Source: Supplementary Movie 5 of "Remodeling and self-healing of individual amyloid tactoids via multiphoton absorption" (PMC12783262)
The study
There are no cells. Short amyloid fibrils made from the milk protein β-lactoglobulin separate in water at pH 2 into liquid-crystalline droplets (tactoids) within an isotropic, disordered solution. The authors use a focused near-infrared femtosecond laser (810 nm, multiphoton absorption) to heat chosen regions of single tactoids, and test how shape and internal order respond.

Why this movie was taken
It follows one cholesteric tactoid (fibril direction twists along an axis) after the laser cut it into three pieces. It is a hybrid tactoid, doped with fluorescent polystyrene nanobeads (30 nm, green). The beads are templated by the fibrils, so the cholesteric order appears as bright and dark bands; one band represents half a turn of the fibrils (the half pitch). Single-panel confocal fluorescence view, sealed capillary. Switching from laser exposure to imaging takes about 7-10 s. The printed clock runs from 0 to about 5 min 42 s. Scale bar 10 µm.

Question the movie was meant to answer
What happens over time to the shape, position and banding of the three pieces after cutting?

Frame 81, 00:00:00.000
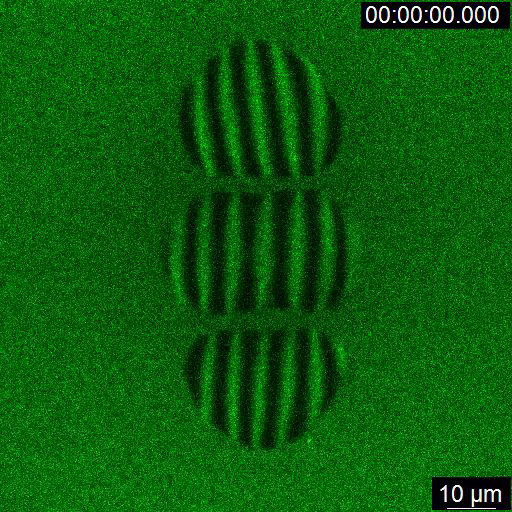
The system is a population of rigid, chiral β-lactoglobulin amyloid fibrils, positively charged at pH 2, sharing one sealed volume between two phases: a disordered solution and an ordered droplet. Fibrils of this kind are known to align because parallel packing frees room for movement, and their chirality adds a steady twist. Droplet shape then balances interfacial tension, fibril anchoring at the interface and the elastic cost of bending or twisting. The nanobeads report this order: bright bands are bead-rich, dark bands bead-poor, and one repeat is half a turn of the fibrils.

The laser has already cut the tactoid across its long axis, probably by local heating that disrupted fibril alignment. Three pieces remain, separated by unbanded gaps about 3 µm wide whose even signal suggests disordered fluid. The cholesteric order has survived right up to the flat cut faces, with a half pitch of roughly 5.5–6 µm in every piece. The bands still roughly line up across the gaps, though those in the upper piece are tilted, and the outer bands follow the curved sides of the parent droplet.

Flat faces and sharp corners are costly in interfacial energy, so the movie tests whether the pieces round up, separate or rejoin, and whether their twist adjusts to the new shapes.

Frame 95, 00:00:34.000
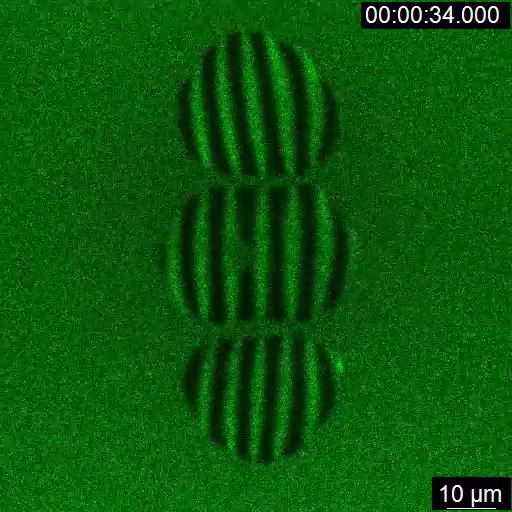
The three pieces are starting to relax from cut slabs toward rounded droplets while keeping their twist. The upper piece's cut face has begun to bulge and its corners have softened, as expected if interfacial tension is removing costly edges. The middle piece, cut on both sides, changes most, lengthening along the parent's long axis from about 26 to 29 µm without narrowing.

The outer pieces are displaced outward by 1-2 µm, yet the gaps shrink, the upper one from about 3.4 to 2.7 µm and the lower one less, because the advancing cut faces outpace the separation. The pieces have not visibly rejoined. The outer pieces lengthen and narrow slightly at nearly constant cross-section, so they are mainly changing shape. Only the middle piece's cross-section clearly grows, by roughly 9%, which could mean that fibrils in the gaps are realigning onto its faces, that material is moving in from outside this optical plane, or that focus has shifted.

The half pitch and band count hardly change. In the middle piece, however, one bead-poor band, already slightly weak at mid-height, becomes bridged there by about 10-16 s and stays broken over about 4 µm, probably a local twist distortion or defect.

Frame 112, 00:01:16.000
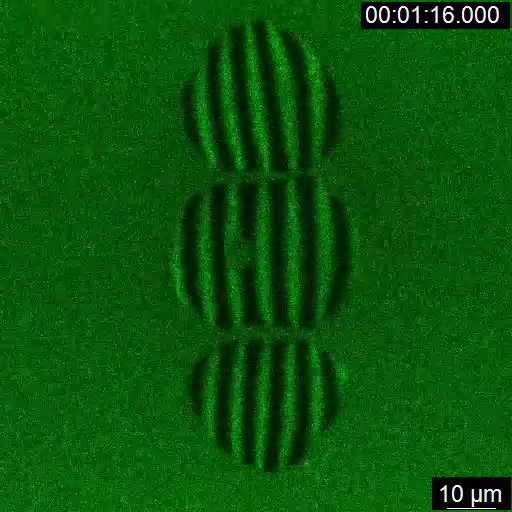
The middle piece is still rounding from a slab, lengthening steadily along the parent's long axis from about 28 to 31 µm. Its cut faces narrow and its corners recede, while its waist stays almost the same width. Interfacial tension is probably drawing fibrils from the edges toward the centres of the faces, but the piece's cross-section also grows by roughly 7%, so moving fibrils about within this plane is not enough: material from above or below the plane, or fibrils realigning from the gaps, must contribute unless focus shifted.

The outer pieces shift outward by about 1.5-2 µm each, roughly what the middle piece's growth requires. I suspect that it pushes them through the thin fluid films between them, which drain slowly. The upper gap stays near 2.6 µm and the lower one narrows from about 3.8 to 3 µm, and no band clearly joins across either, so the pieces stay separate.

Half pitch stays near 6 µm, and the upper piece's bands keep their tilt. The broken bead-poor band in the middle piece has not healed; the break is, if anything, slightly longer and brighter. Outer shape is therefore relaxing while the twist spacing holds, and this local distortion persists within it.

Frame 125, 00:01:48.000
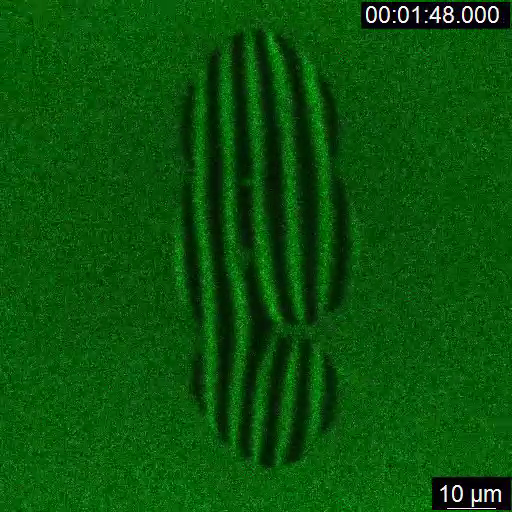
The pieces are coalescing: the fluid films between them have ruptured, and aligned fibrils now run from one piece into the next. After more than a minute of slow thinning, a bridge appears by 1:22 at one side of the upper gap; the far side joins by about 1:30, and the two closures leave only a small bead-rich remnant, in the same bead-poor band that is broken lower down. The lower gap joins at about 1:28 on the side opposite the first bridge, but half of it is still an open cleft. The earlier outward shift reverses, the chain shortening by roughly 2-3 µm, as expected if interfacial tension pulls on the new necks.

Bands join one to one, probably because the cut left the two sides nearly in register. Across the upper join both sides turn to match: the upper piece loses about 2° of tilt, while the middle piece's bands swing about 4° toward it. That raises their mismatch with the lower piece from about 4° to 10°, so bands must curve around the open cleft.

Half pitch stays near 6-6.2 µm. The break in the bead-poor band shrinks from about 4.5 to 2.5 µm once the pieces join, though it is not yet closed. Notches at the former gaps show shape lagging behind internal reconnection.

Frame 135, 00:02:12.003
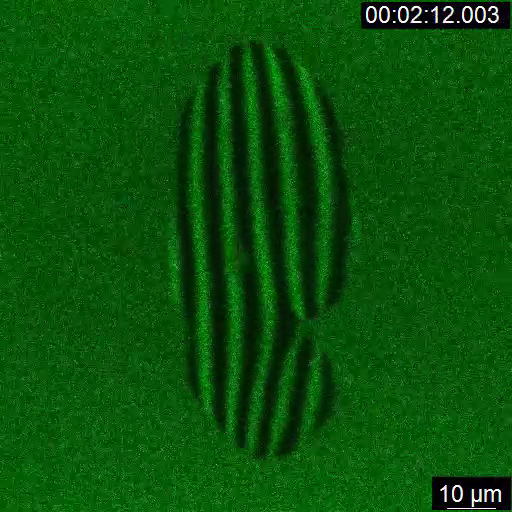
Surface tension and nematic-like alignment are now pulling the joined droplet into one body, band by band. The lower cleft closes inward to outward: the third bead-rich band, cut off at the cleft before, meets its counterpart by about 2:00-2:04, so the front advances roughly one half pitch (about 6 µm) in 24 s. The fourth and fifth bands remain parted at an open notch. This is slower than the upper closure, probably because bands meet here at an angle of about 10°, and fibrils must rotate to match; the fresh joint is a sharp chevron, showing that elastic bending has not yet relaxed.

Meanwhile the upper notches and the notch on the joined side of the lower neck smooth out, and both ends draw in, shortening the droplet from about 89 to 84 µm. At the waist the half pitch edges up from about 6.2 to 6.3 µm, in step with a slight widening, which suggests that the same layers are being spread rather than new ones added.

The last trace of the upper gap disappears by about 1:54. The broken bead-poor band regains a thin continuous core by about 2:12; what remains of the bridge is a faint spur bulging from the neighbouring bead-rich band.

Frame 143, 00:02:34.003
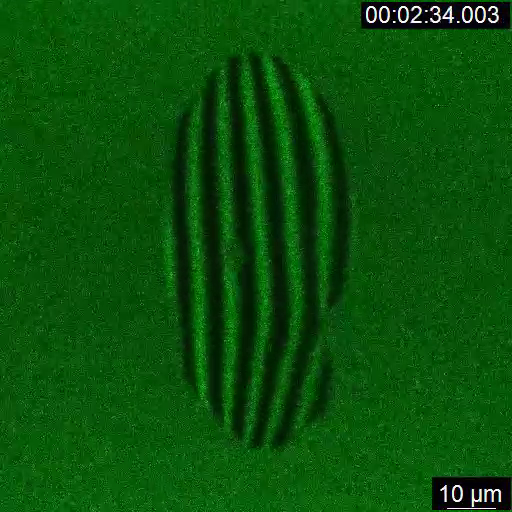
The lower cleft keeps closing from inside outward, and cholesteric order now spans all but the outermost layer. The fourth bead-rich band makes contact between about 2:16 and 2:24 and quickly thickens, then the bead-poor band outside it becomes continuous by about 2:30. The front thus again gains roughly one half pitch in about 20 s. The fifth band now meets its counterpart along the edge of a shallow notch, where it opens onto the outside fluid; only the outermost bead-poor layer is still clearly interrupted.

The sharp chevrons soften into smooth bends once bands join, as expected if fibrils rotate to spread elastic distortion, although the lower piece keeps its tilt.

Both ends retract, shortening the droplet from about 84 to 80 µm while its middle widens by about 1 µm, probably as interfacial tension drives fibrils inward. The same five interior bead-rich bands span the wider waist, and their half pitch rises slightly, to about 6.4-6.5 µm, so the layers spread with the droplet instead of increasing in number. The faint spur on the once-broken band also remains, without cutting across it.

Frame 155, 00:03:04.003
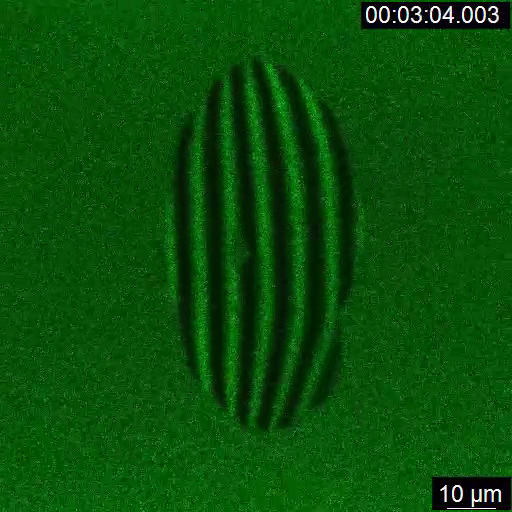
The droplet is still trading length for width under interfacial tension, now as one body. It shortens from about 80 to 75 µm, mostly by retraction of the lower end, and widens by about 1 µm, roughly what constant volume requires for an approximately axisymmetric shape. Shortening is slightly slower than before, probably because the sharpest curvatures have gone.

The lower cleft has shrunk to a shallow dent. The fifth bead-rich band now runs smoothly past it, while the outermost bead-poor layer is thinned there and not clearly continuous. The lower piece's bands remain tilted, so the join relaxes as a broad bend.

A bead-rich rim lies outside the last bead-poor layer at the equator, strong on the flank opposite the dent and faint on the dent's side. The middle piece already carried these rims just after the cut, so they are inherited outer layers rather than new half-turns. The half pitch meanwhile rises from about 6.45 to 6.65 µm in proportion to the width, so the droplet widens by spreading existing layers. The once-broken bead-poor band stays continuous beside a small, fading spur.

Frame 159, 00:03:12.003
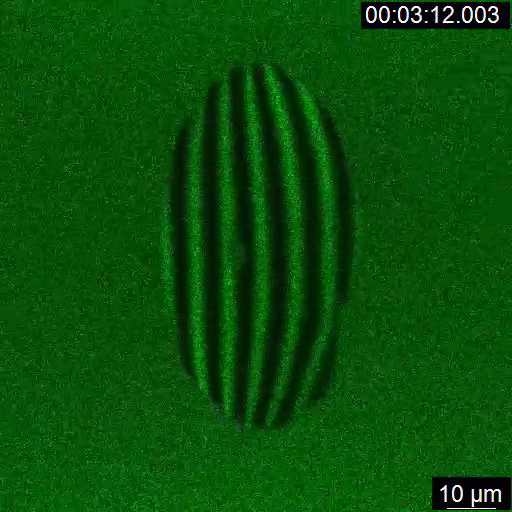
The merged droplet is still relaxing slowly under interfacial tension. It shortens from about 75 to 73 µm, both ends look slightly blunter, and any widening is close to frame-to-frame variation. The five interior bead-rich bands keep a half pitch near 6.7 µm, so fibrils are being redistributed without a measurable change in twist over these 8 s.

At the dent, the outermost bead-poor layer remains interrupted, and the fifth bead-rich band still borders the outside fluid there. This last layer is closing much more slowly than the inner ones did, probably because the shallow dent has little curvature left to drive it and the lower piece's tilted fibrils must still rotate.

The bead-rich rim remains stronger and longer on the flank opposite the dent, about 20 µm along the equator, with little change in brightness or length. It is therefore a stable outer layer of the droplet, not one being added now. The spur beside the once-broken bead-poor band persists as a small swelling that does not cut across it.

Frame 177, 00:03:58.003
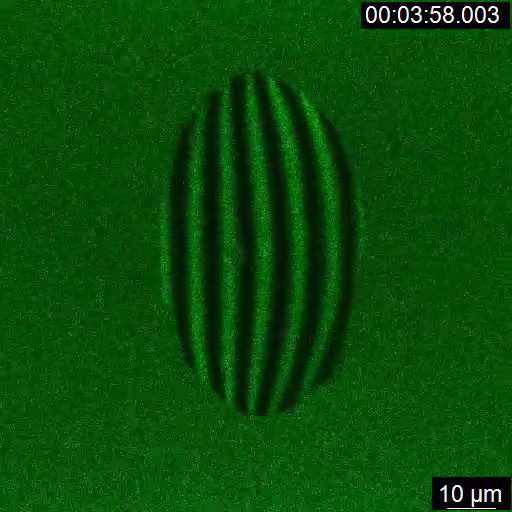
The last cut layer has rejoined, and the droplet is relaxing as one continuous cholesteric body. The outermost bead-poor layer runs thinly past the former dent by about 3:18-3:22, then thickens until the flank is smooth. Its sharp bend spreads into a gentle curve, as expected if fibrils near the join rotate to share the distortion, although the lower bands' average tilt of about 4° hardly changes.

Interfacial tension still trades length for width: the droplet shortens steadily from about 73 to 70 µm and widens by about 1 µm, consistent with conserved volume.

The five interior bands spread slightly, taking the half pitch from about 6.7 to 6.9 µm in the same proportion as the width; layers are probably being stretched as the droplet widens, although helix-axis tilt or a focus shift could contribute. The equatorial rims persist on both flanks without growing into a further band. The spur on the once-broken bead-poor band fades until it is barely distinguishable, so the distortion is annealing or leaving this plane.

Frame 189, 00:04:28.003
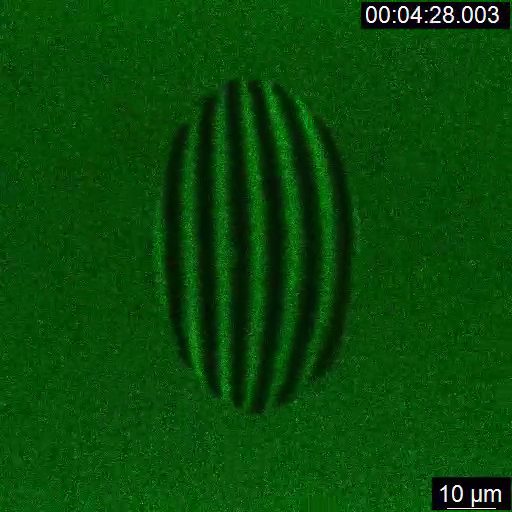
The healed droplet is still rounding, but more slowly, as expected when interfacial tension has less excess curvature left to remove and must work against the elasticity of the twisted layers. It shortens from about 70 to 68 µm, mostly at the upper end; constant volume would call for only about 0.5 µm of widening, about what the waist shows.

The five interior bead-rich bands stay about 7 µm apart, edging from about 6.9 to 7.0 µm as the waist widens, so the slow spreading of layers has not stopped. The outermost bead-poor layers end on the shoulders, about 10 µm short of the poles, rather than running to them, as they have since the pieces joined; these layers are probably cropped by the curved interface. Rims persist at the equator without a clear new layer.

The spur on the once-broken bead-poor band is down to the band's ordinary variation by about 4:10, leaving only a slight swelling of its bead-rich neighbour. That suggests slow elastic healing of the distortion, though it could also have moved out of this plane.

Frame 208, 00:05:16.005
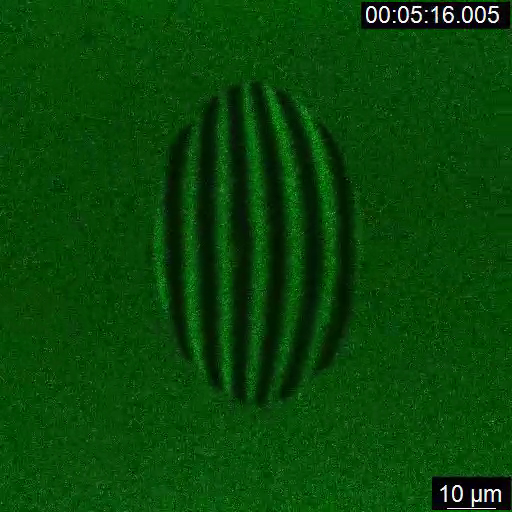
The healed droplet is nearing the slow end of its relaxation, with interfacial tension still drawing in both poles. It shortens from about 68 to 65 µm in 48 s, slightly slower than in the previous interval. Conserved volume would require only about 0.7 µm of widening, close to the limit of what can be resolved here. The droplet remains elongated, about 1.6 times longer than wide, probably because little excess curvature is left to drive flow against viscosity and the elasticity of the twisted layers. This slowing fits other work, in which stretched β-lactoglobulin tactoids recover their shape along a single exponential (PMC9120485); these frames cannot show where it will stop.

The five interior bead-rich bands stay about 7 µm apart, changing by less than 0.1 µm. The equatorial rim persists without becoming a full layer, and the outer bead-poor layers still end on opposite shoulders, where bead-rich fluid blends with the outside and exaggerates the step.

The once-broken bead-poor band looks continuous throughout the interval, making healing of that distortion more convincing, although it could have left this plane.

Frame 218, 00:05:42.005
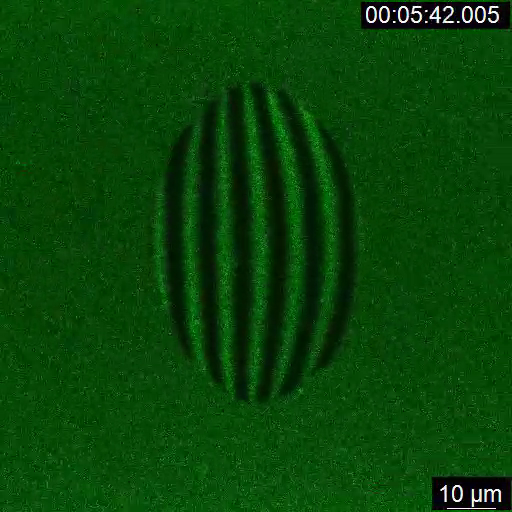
The healed droplet is still creeping toward a rounder shape: interfacial tension shortens it by about 1 µm, from about 65 to 64 µm, at only slightly less than the previous rate. It stays about 1.6 times longer than wide. Since the droplet became one continuous body its length has followed a single exponential with a time constant near 100 s, which would level off near 62 µm, so it is probably close to, but not yet at, its final shape. Tactoids of this protein are known to relax in this way (PMC9120485). The remaining driving force is probably small against viscosity and the elastic and anchoring costs of the twisted layers.

The five interior bead-rich bands remain continuous at about 7 µm apart, and the equatorial rim has not become a full layer. The outer bead-poor layers still end on the shoulders. The once-broken band stays unbridged, which favours healing, although movement out of this plane is not excluded.

Over the movie, the three pieces have therefore merged into one shorter, wider cholesteric droplet whose half pitch ends modestly larger than the initial 5.5-6 µm, in proportion to the widening of the waist.

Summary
Rigid, chiral amyloid fibrils form an ordered droplet whose shape balances interfacial tension against anchoring and twist elasticity. At 0:00 the cut has left three banded pieces with flat faces. Until about 1:16 the pieces round up. The middle one lengthens along the bands from about 26 to 31 µm, its faces advancing as the outer pieces shift outward, so the thin films between them persist. The upper film ruptures by 1:22 and closes from both sides by about 1:34, apart from a remnant gone by 1:54. The lower joins on the opposite flank at about 1:28, then closes layer by layer toward the other, finishing at about 3:22. Bands join one to one, and mismatched bands bend and rotate to connect. Interfacial tension probably drives the later shortening, from about 91 µm at 1:20 to 89 µm at 1:48, 70 µm at 3:58 and 64 µm at 5:42, with widening consistent with roughly constant volume. The droplet ends about 1.6 times longer than wide and still shortening by about 0.04 µm/s.

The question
The pieces first round up and move slightly apart, then merge into one smooth, shorter, wider cholesteric droplet. The movie answers this clearly for shape and position: separate pieces at 0:00, half-closed cleft at 1:48, shallow dent at 3:04, smooth flank at 3:58, compact droplet at 5:42. Banding survives throughout, with five interior bead-rich bands reconnecting across both cuts. The half pitch at the waist stays near 6.1 µm while the pieces are separate, then rises smoothly to about 7.1 µm in step with the waist's width; one optical plane cannot exclude some tilt or focus drift. Late shortening follows a single exponential with a time constant near 100 s, as reported for stretched tactoids of this protein (PMC9120485), and points to a final length near 62 µm. The movie cannot confirm that end point, or show the forces responsible.

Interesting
The lower cut heals like a zipper, about 20-30 s per half pitch for inner layers but longer for the outermost, whereas most of the upper cut closes in about 12 s. Joining the upper piece swings the middle bands toward it, raising their mismatch with the lower piece from about 4° to 10°, so fibril rotation may limit the lower closure. The timing is clear, the cause a guess. Cuts with controlled piece tilt would test it. In the companion movie of a tactoid cut into four, a fork in the bands is still present after 8 min, so one-to-one rejoining is not guaranteed.

A bead-poor band in the middle piece breaks by 10-16 s. The break keeps its length until the pieces join, then shrinks; the band's core is continuous by about 2:12, and the leftover spur fades by about 4:10. This could be a twist defect from the cut that anneals once bands reconnect; in other amyloid droplets, dislocations are costly and usually expelled (PMC6718687). Confidence is moderate, since it may have left the plane; three-dimensional stacks or polarised microscopy would tell.

The droplet widens by about 15% without gaining a full interior band, and the half pitch rises by the same fraction, so the layers appear to spread with the shape. The equatorial rims are not new half-turns: the middle piece carries them from 0:00. Confidence in spreading is moderate to high within this plane; compare pitch in stacks with an uncut droplet of the same size.

